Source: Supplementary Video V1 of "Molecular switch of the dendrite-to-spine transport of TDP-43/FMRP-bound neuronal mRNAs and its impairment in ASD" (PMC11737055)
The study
The authors use cultured mouse primary hippocampal neurons to study how RNA-binding proteins TDP-43 and FMRP handle Rac1 mRNA in dendrites and spines, with or without the group 1 mGluR agonist DHPG.

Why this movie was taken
It follows a TRICK reporter RNA carrying the Rac1 3′-UTR in a day-14 neuron, most likely mock-treated as the control for brief DHPG. PCP-GFP (green) binds repeats in the coding sequence and MCP-RFP (red) binds repeats in the untranslated region. The authors score yellow or green granules as untranslating and red granules as translating. Spinning-disc confocal, single merged panel. White lines mark the dendrite and spine boundaries, which the paper says were drawn from DIC images; the side protrusions of the outline are spines. Scale bar 5 µm. A printed clock, apparently min:s, reads 3:00 in the last frame; the first frame shows only outline and scale bar.

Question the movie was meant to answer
How do the reporter RNA granules behave over time in the dendrite and spines, in position and in colour?

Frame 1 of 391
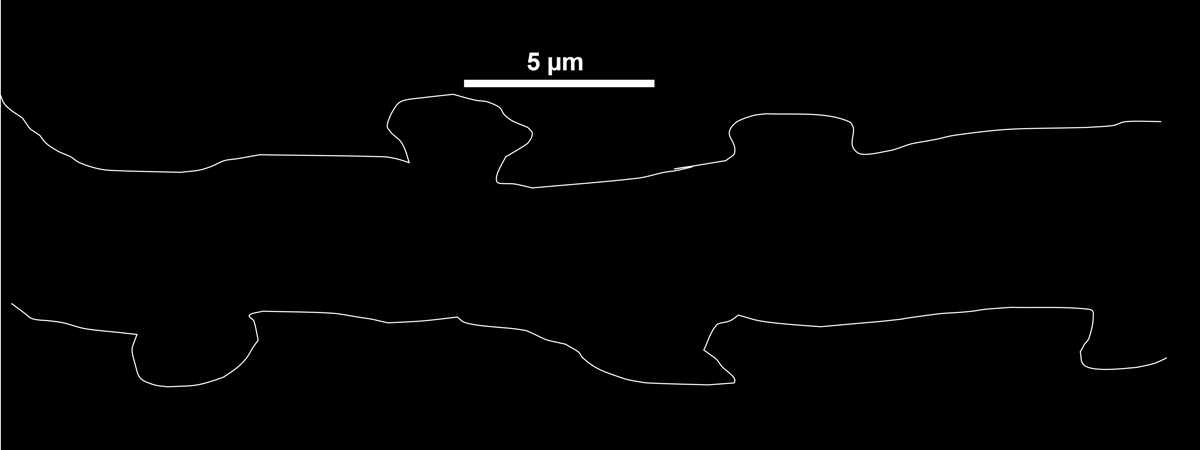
The subject is a stretch of dendrite, about 30 µm long, from a cultured mouse hippocampal neuron at day 14, when spines are forming and maturing. The traced membrane shows a shaft some 4-4.7 µm across bearing five protrusions scored as spines, one cut off at the field's edge. They are broad and thick-necked, so the neck should be a modest barrier to RNA granules, though a hand-drawn outline may exaggerate their width.

Neurons pack many mRNAs with RNA-binding proteins into repressed granules, which motors carry along dendritic microtubules and which can be translated near synapses. Rac1 protein drives actin remodelling in spines, so local synthesis could shape them. Here the Rac1 3′-UTR is attached to a TRICK reporter. An untranslated RNA carries PCP-GFP on its coding sequence and MCP-RFP on its untranslated region. The first ribosome to pass displaces PCP-GFP, leaving MCP-RFP alone, so the loss reports that translation has occurred, not its current rate.

If this is the mock control, it tests how granules move and whether they lose PCP-GFP without mGluR stimulation. No granule signal from either coat protein appears yet, only the outline, so RNA position and translation state cannot be judged. This is probably a blank lead-in, not an RNA-free dendrite.

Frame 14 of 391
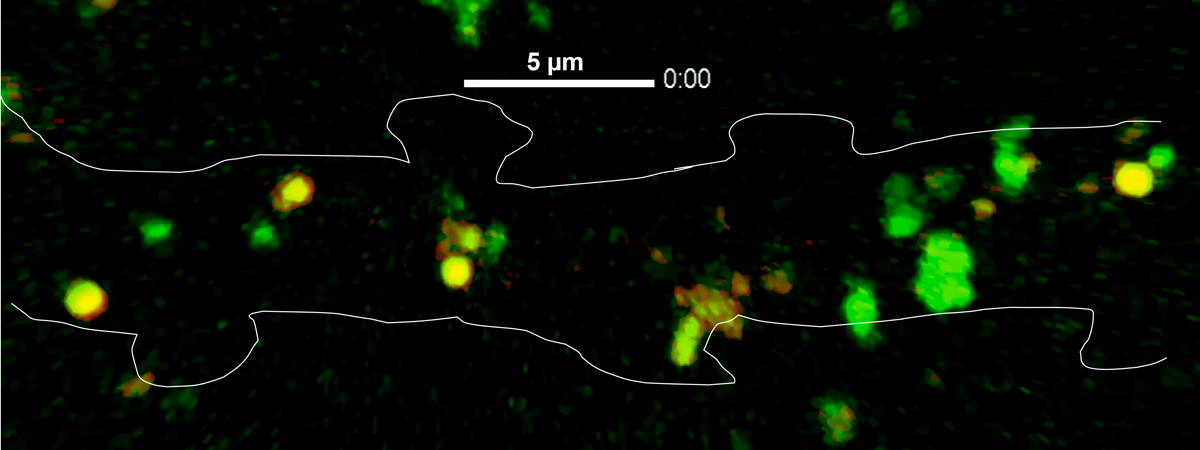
At the clock's zero, most of the reporter RNA appears to sit in an untranslated store within the dendritic shaft. Several compact granules, about 1 µm across, carry both PCP-GFP and MCP-RFP, so their coding sequences have probably not been cleared by a ribosome. At that size each probably holds many RNAs, although blur enlarges them. The blank opening was indeed a lead-in, so this is a starting distribution, not granules arriving.

One elongated double-labelled granule occupies the mouth of the lower middle spine. Beside it, at the spine base, is a looser cluster richer in MCP-RFP, perhaps a mix of translated and untranslated RNA. The two upper spines hold no clear granule.

Larger PCP-GFP-dominated bodies, up to 2 µm, lie along one end of the shaft. Translation cannot explain them, since it removes PCP-GFP; weak MCP-RFP binding or aggregated coat protein could. Signal outside the outline may belong to neighbouring processes.

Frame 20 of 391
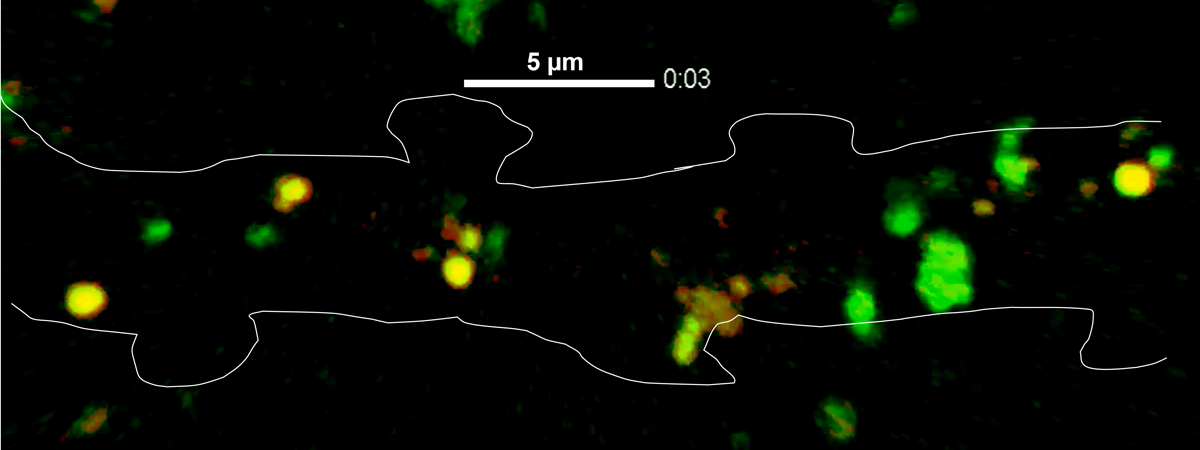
The dendrite's large granules are held in place while a few small ones move. Over three seconds the micrometre-sized double-labelled granules keep both coats and barely shift, so this store shows no sign of entering translation. Anchoring to the cytoskeleton or drag on such bulky assemblies could hold them. The elongated granule at the lower middle spine's mouth also stays put, so it is docked there rather than passing through.

By contrast, the small mixed granule at the edge of the lower left spine is gone, and a similar one lies about 1.5 µm farther out, beyond the outline. If they are the same granule, it covered roughly 0.5 µm/s, within the range of motor-driven RNA transport in other neurons. It was then probably in a neighbouring process crossing the spine tip, not in the spine itself.

Beside the mid-shaft cluster, a small MCP-RFP-rich granule now stands apart, perhaps split off, though two time points cannot exclude a focus change.

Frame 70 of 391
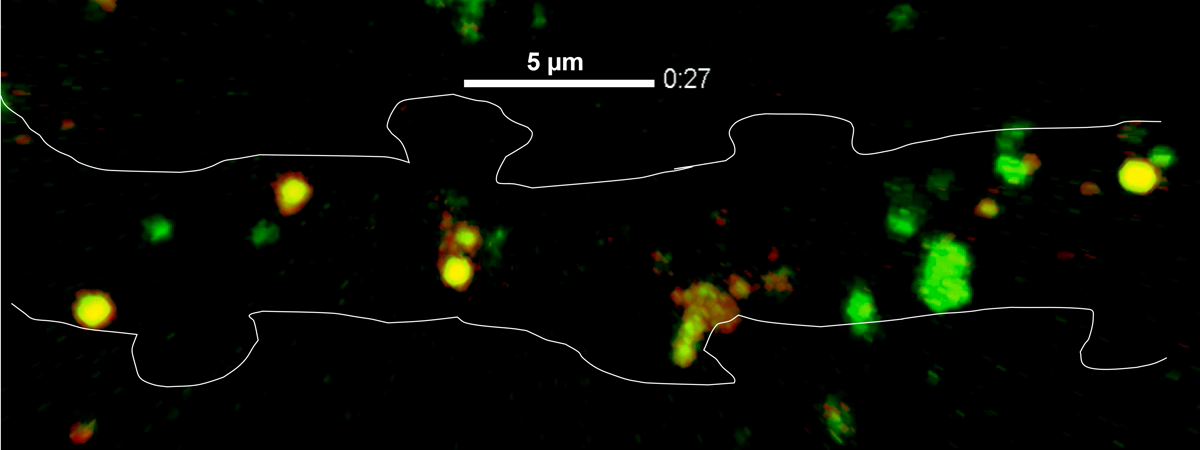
The dendrite's RNA store stays untranslated, but tethered granules jostle and swap neighbours. The large granule nearest the lower left spine makes the clearest move. At 0:18 its MCP-RFP lies about 0.6 µm from its PCP-GFP, yet by 0:21 the two overlap again. Translation would remove PCP-GFP rather than shift it sideways, so the granule probably lurched between the two colours' exposures. By 0:27 it sits about 0.3 µm nearer the membrane beside that spine, still outside it. A micrometre-wide store can therefore move in bursts, perhaps pulled by motors on an elastic tether.

A small mixed granule separates by about 1 µm from the upper left granule at 0:09, then is back against it by 0:15, suggesting reversible contact. The granule beyond the lower left spine drifts back and forth, so my earlier speed does not indicate sustained transport. The docked granule stays put, and no clear granule enters the upper spines.

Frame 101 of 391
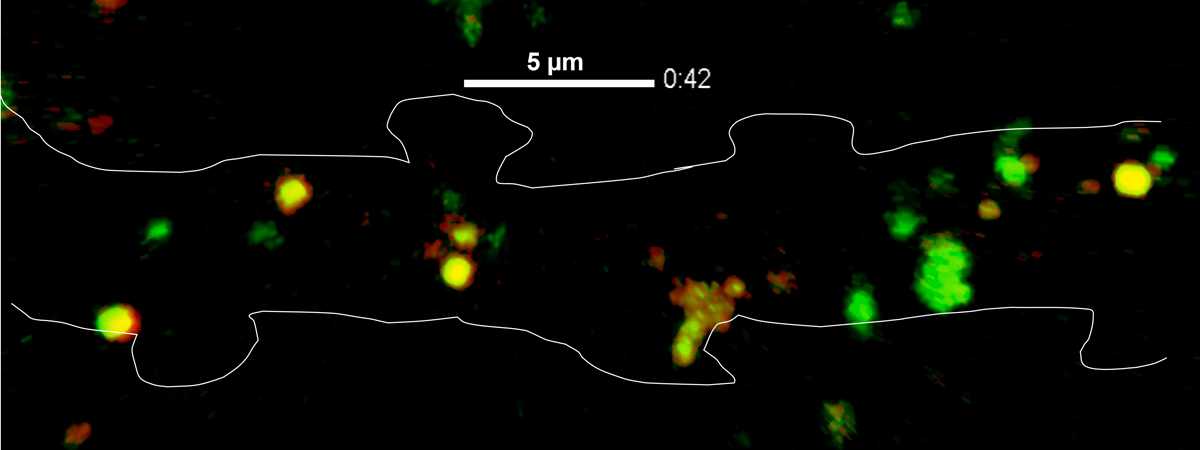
The large untranslated granule beside the lower left spine advances toward the spine's base. It barely moves until 0:33, shifts about 0.4-0.5 µm by 0:36, then creeps on, ending about 0.7 µm from its 0:27 position and overlapping the traced membrane at the near edge of the spine neck. It has not recoiled, so my elastic-tether idea looks weaker; intermittent motor pulling or cytoskeletal flow seems more likely, though confined wandering remains possible. A crescent of MCP-RFP leads on the spine side while PCP-GFP trails. That probably reflects movement between exposures rather than translation, since PCP-GFP remains bright.

Smaller material keeps making reversible contacts. A lobe protrudes from the upper left granule at 0:33-0:36 and is drawn back by 0:39, while an MCP-RFP-rich granule swings out from the mid-shaft cluster and back. The elongated granule remains docked, so basal behaviour is local rearrangement, without clear entry into spines or loss of PCP-GFP.

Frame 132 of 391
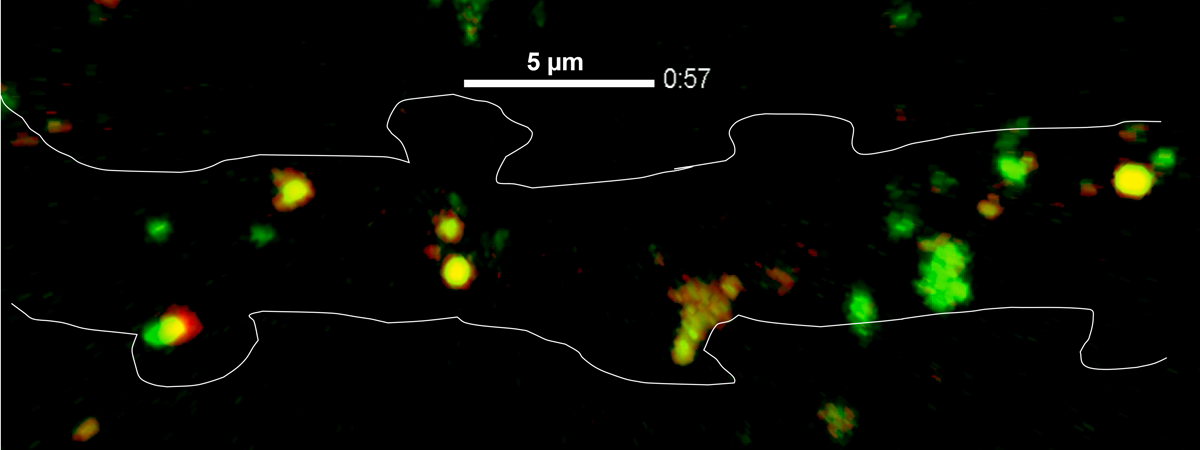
Two kinds of directed transport now appear, probably motor-driven. A small MCP-RFP-rich granule starts outside the upper membrane at 0:42 and advances at every time point, covering about 5 µm at roughly 0.4 µm/s to reach the upper left granule by 0:54. It is no longer separate at 0:57, so it may have joined that granule or left focus. Weak PCP-GFP trails it, as expected for motion between exposures, so this is not clearly translated RNA. It crosses the traced line, so either the outline is approximate there or the granule travelled in an overlying process.

The large untranslated granule creeps about 0.4 µm until 0:54, then jumps roughly 1 µm in three seconds into the lower left spine's mouth. MCP-RFP leads PCP-GFP by about 0.4 µm, again fitting movement. This pause-and-run pattern favours intermittent motor pulling over cytoskeletal flow. The run parallels the shaft, so the granule may be passing the spine rather than entering. Other large granules stay anchored.

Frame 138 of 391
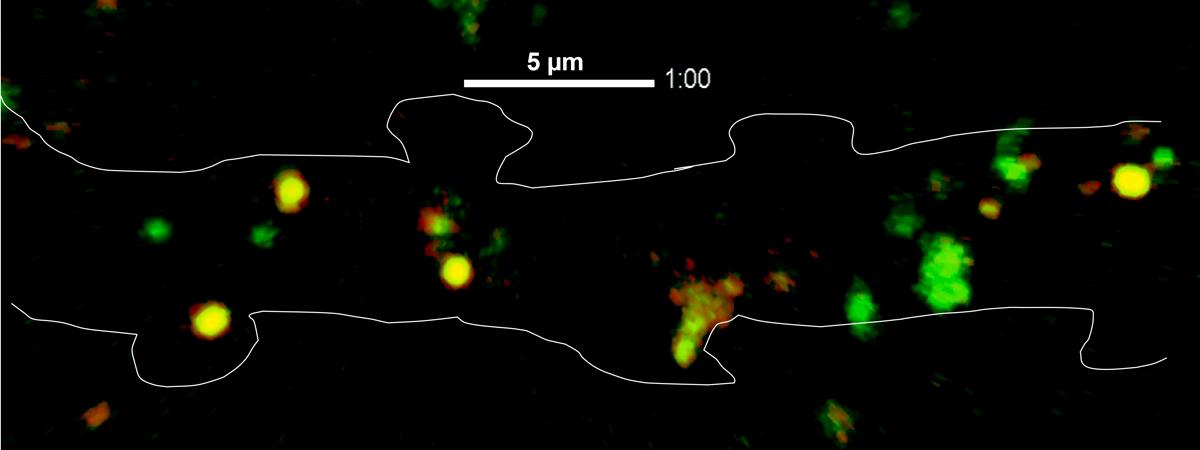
The large untranslated granule is still running, and its two coats have come back together. In three seconds its PCP-GFP advances about 1.2 µm and its MCP-RFP about 0.8 µm, until they overlap almost completely, with PCP-GFP still bright. This supports reading the earlier offset as movement between exposures, not ribosomes stripping PCP-GFP. Two successive steps of about 1 µm in the same direction, at roughly 0.3-0.4 µm/s, strengthen the case for a motor-driven run. The granule has crossed the middle of the lower left spine's mouth and veered slightly toward the shaft, so it is passing the spine so far, probably on a track along the shaft.

The upper left granule has lost its side lobes and become rounder, perhaps absorbing attached material, though such lobes have come and gone before. In the mid-shaft pair, the upper granule loosens and its MCP-RFP shifts sideways, while its partner stays anchored; PCP-GFP remains, so this is probably movement or rearrangement rather than translation.

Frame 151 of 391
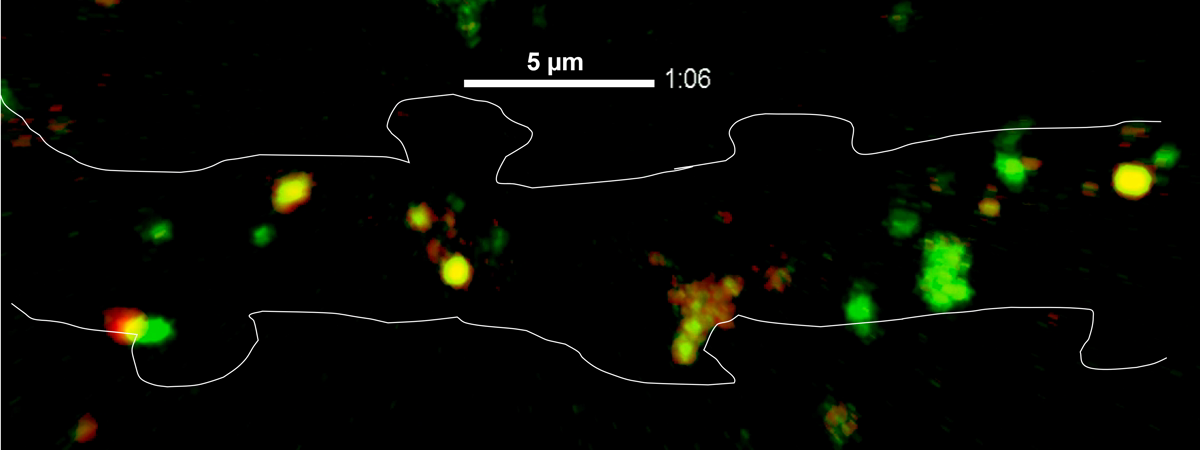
The large untranslated granule pauses in the lower left spine's mouth, then reverses and runs back toward the side it came from. At 1:03 its PCP-GFP has barely moved (under 0.1 µm), while MCP-RFP already sits about 0.5 µm back along the incoming path, as if the granule turned between the two exposures. By 1:06 both coats have moved about 1.7 µm the same way, nearly 0.6 µm/s and its fastest step so far, bringing MCP-RFP to the neck edge it entered by. MCP-RFP led in the opposite direction on the way in, so the offset follows the direction of travel; PCP-GFP stays bright, so there is no sign of translation. The granule sampled the mouth for only a few seconds and was not captured there. A fast run immediately after a turn suggests a switch between opposing motors, or onto a microtubule of the other polarity.

The upper mid-shaft granule condenses into a compact double-labelled body and moves about 0.6 µm farther from its anchored partner. This supports movement over PCP-GFP loss, although small MCP-RFP-rich fragments remain between the two. The cluster docked at the lower middle spine stays put, so anchoring and transport coexist in this dendrite.

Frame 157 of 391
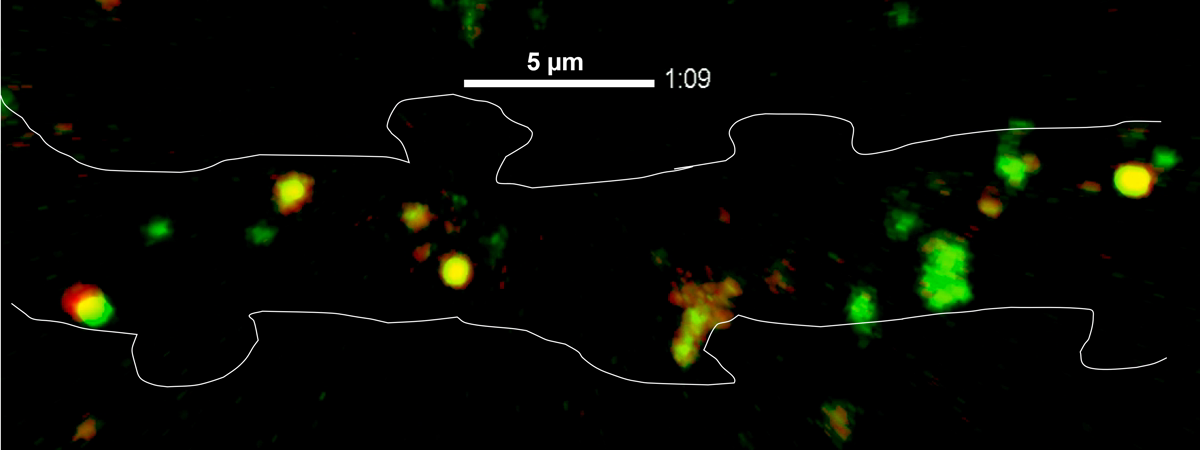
The large untranslated granule keeps running back and leaves the lower left spine by the side it entered, so its visit ended without delivery. In three seconds its PCP-GFP moves about 1.5 µm and its MCP-RFP about 1.3 µm, or roughly 0.4-0.5 µm/s. It is now back inside the traced shaft, within about 0.1 µm of where it sat at 0:27. Such a close return to an old position suggests that it is following the same track in both directions, probably a microtubule or a tight bundle that curves away from the membrane here. Two fast steps in a row favour motor pulling over a slack tether, though recoil along a stretched tether would also end near the old site.

MCP-RFP still leads, but the gap has shrunk from about 0.5 to 0.3 µm and has turned with the granule's path. That fits motion between exposures, perhaps with the granule slowing, and PCP-GFP remains bright, so there is no sign of translation.

The small PCP-GFP-rich bodies nearby barely move, so bulk cytoplasmic flow is an unlikely cause. The docked cluster and the anchored mid-shaft granule also hold their places.

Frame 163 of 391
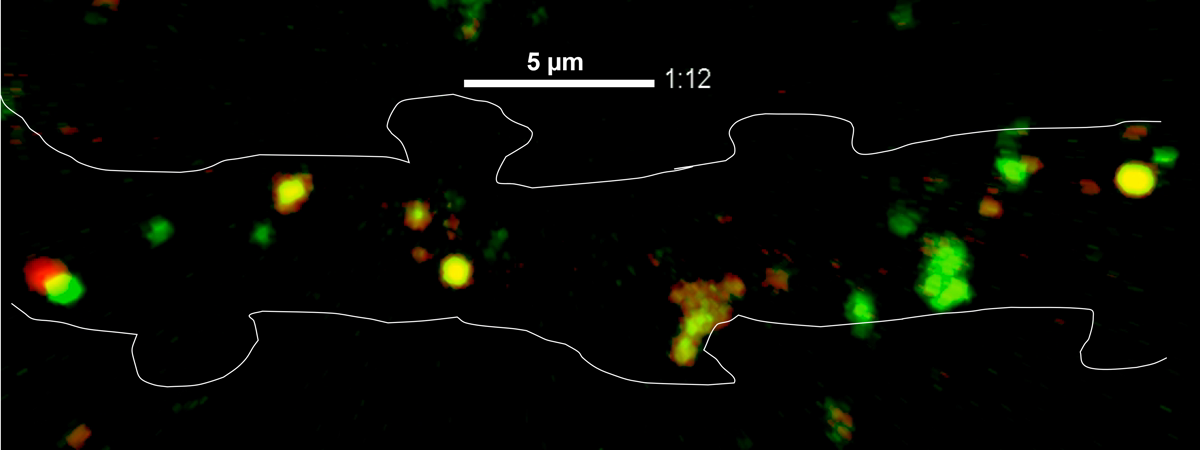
The large untranslated granule slows but keeps running away from the lower left spine, angling from the membrane toward the middle of the shaft. Its PCP-GFP advances about 1.0 µm in three seconds and its MCP-RFP about 1.2 µm (0.3-0.4 µm/s). It is now about 0.6 µm beyond the place where it started the recording, on the side away from the spine. A recoiling tether should have stopped near that resting place, so a motor-driven run is the better explanation. The gap between the coats has widened from about 0.3 to 0.5 µm along the path, with both still bright, as expected if the granule has sped up again; translation would have dimmed PCP-GFP instead.

Since turning at 1:03 its PCP-GFP has travelled about 4 µm without reversing. Dendritic microtubules run both ways in cultured hippocampal neurons (PMC5746200), and the cell body is out of view, so neither the motor nor the direction relative to the soma can be named.

The other large granules and the docked cluster barely shift, so motion remains specific to this granule.

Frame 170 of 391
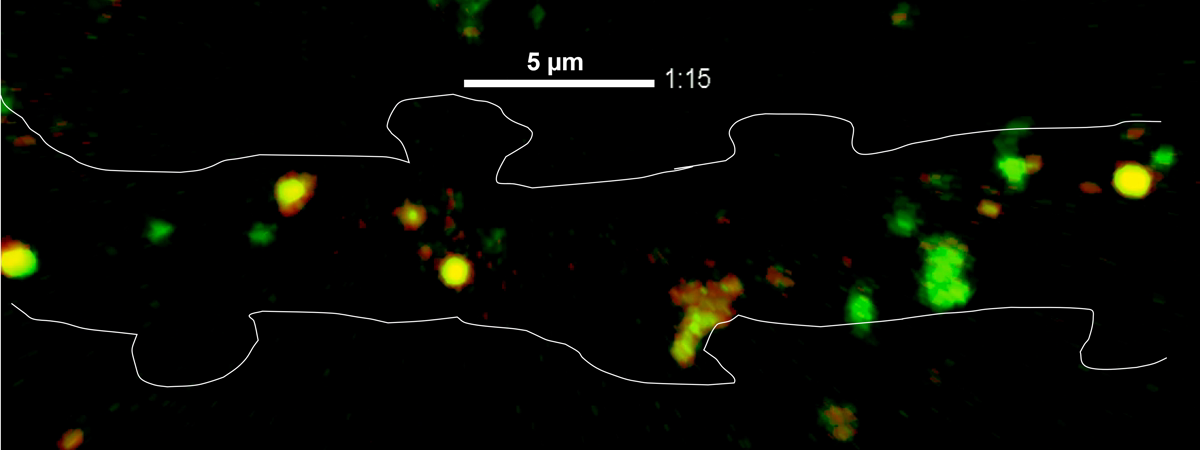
The large untranslated granule reaches the edge of the field, at the end of the run that took it away from the lower left spine. Its PCP-GFP advances about 1.4 µm in three seconds (roughly 0.45 µm/s), and its MCP-RFP covers at least about 1 µm, though the field edge now clips the granule. The coats overlap again, with PCP-GFP still bright. As at 1:00, this supports movement between exposures rather than translation as the cause of the earlier split, and the granule may now be slowing or pausing.

Since its turn at 1:03 the PCP-GFP has travelled about 5.5 µm without reversing, averaging near 0.46 µm/s. RNA can therefore probably travel by motor through the shaft while still untranslated, and can visit a spine's mouth and retreat without delivery. Average run speeds near 1 µm/s are reported for β-actin mRNA in mouse hippocampal dendrites (PMC10946522), so this bulky body is somewhat slow, although three-second sampling hides brief pauses. If this granule disappears next, that would most likely mean export from view, not translation or decay.

The remaining large granules and the docked cluster shift by little more than 0.1 µm, so anchoring still dominates here.

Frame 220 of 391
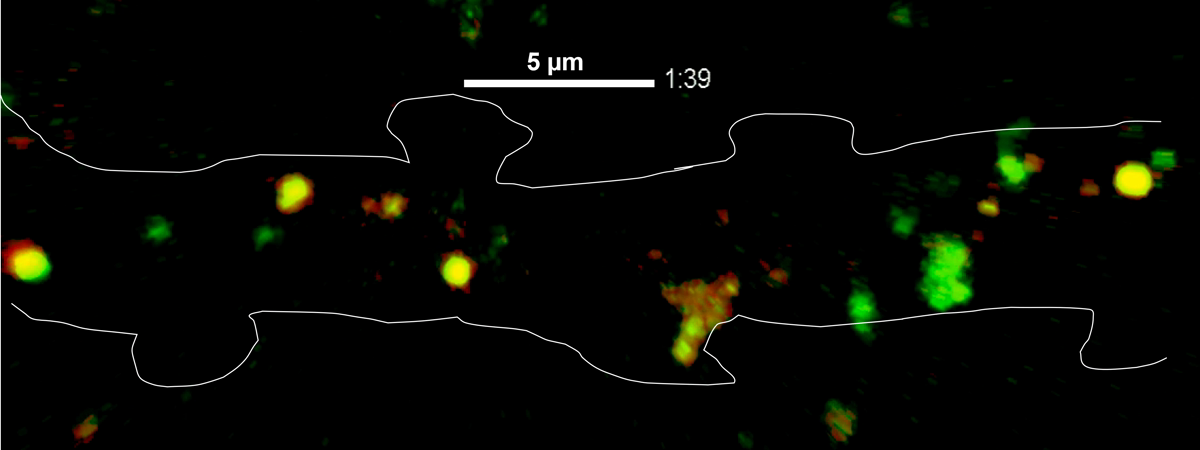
The large untranslated granule stops its run and stays in this segment, so my suggestion of export was premature. From 1:15 it slides about 0.7 µm back toward the lower left spine by 1:27, returns to the field edge by 1:33 and ends slightly inside it. Such short reversals fit opposing motors, or one motor switching between microtubules of mixed polarity, though loose tethering remains possible. MCP-RFP lies on the spine side at 1:18 and 1:36 but on the edge side at 1:30 and 1:39. Translation would not make that offset flip. Motion between exposures can, and at 1:36 and 1:39 the granule was probably wobbling by about 0.4 µm faster than the three-second sampling resolves. PCP-GFP stays bright.

A small MCP-RFP-rich fragment appears beside the upper left granule at 1:18, probably shed from it, and drifts toward the upper mid-shaft granule. That granule shifts about 0.6 µm toward it, and from 1:33 they touch, suggesting granules may exchange material. The docked cluster and other large granules hold their places, and no clear granule enters the upper spines.

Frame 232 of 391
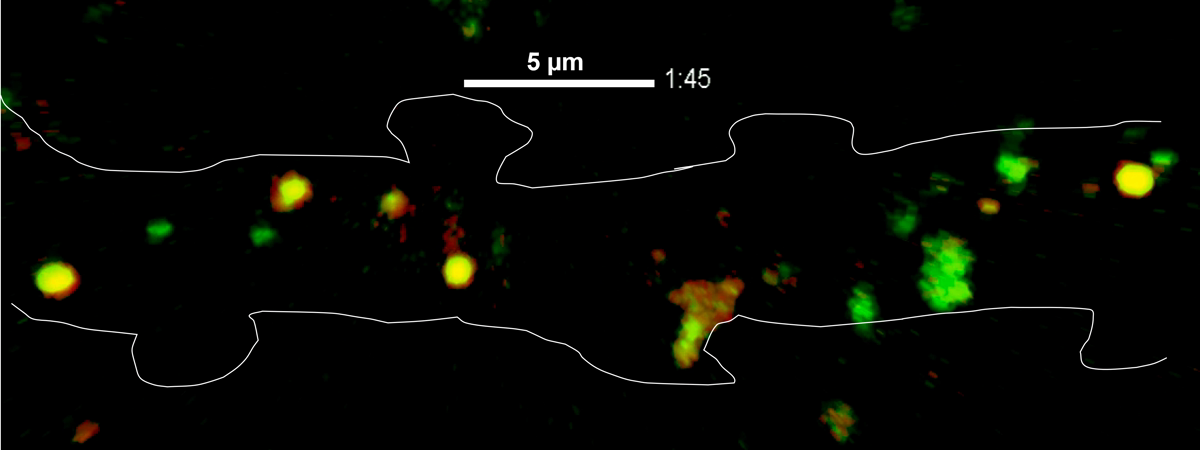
The large untranslated granule leaves the field edge and heads back along the dendrite toward the lower left spine, whose mouth it visited about 45 s earlier. Its PCP-GFP holds still until 1:42, while MCP-RFP flips from the edge side to the spine side, a shift of roughly 0.4 µm. By 1:45 PCP-GFP has followed about 0.8 µm toward the spine and the coats nearly overlap again. MCP-RFP thus foreshadowed the turn, another sign that the offset tracks motion rather than translation; PCP-GFP remains bright. This step, at about 0.25 µm/s, is slower than the run to the field edge but carries the granule beyond its recent back-and-forth range. That favours renewed motor pulling over loose tethering, though one step cannot establish a sustained return.

The MCP-RFP-rich fragment merges visually with the upper mid-shaft granule, which becomes a single compact body by 1:45. They may have fused, but new MCP-RFP specks just beside it could mean that material is also breaking away. The other large granules and the docked cluster stay anchored.

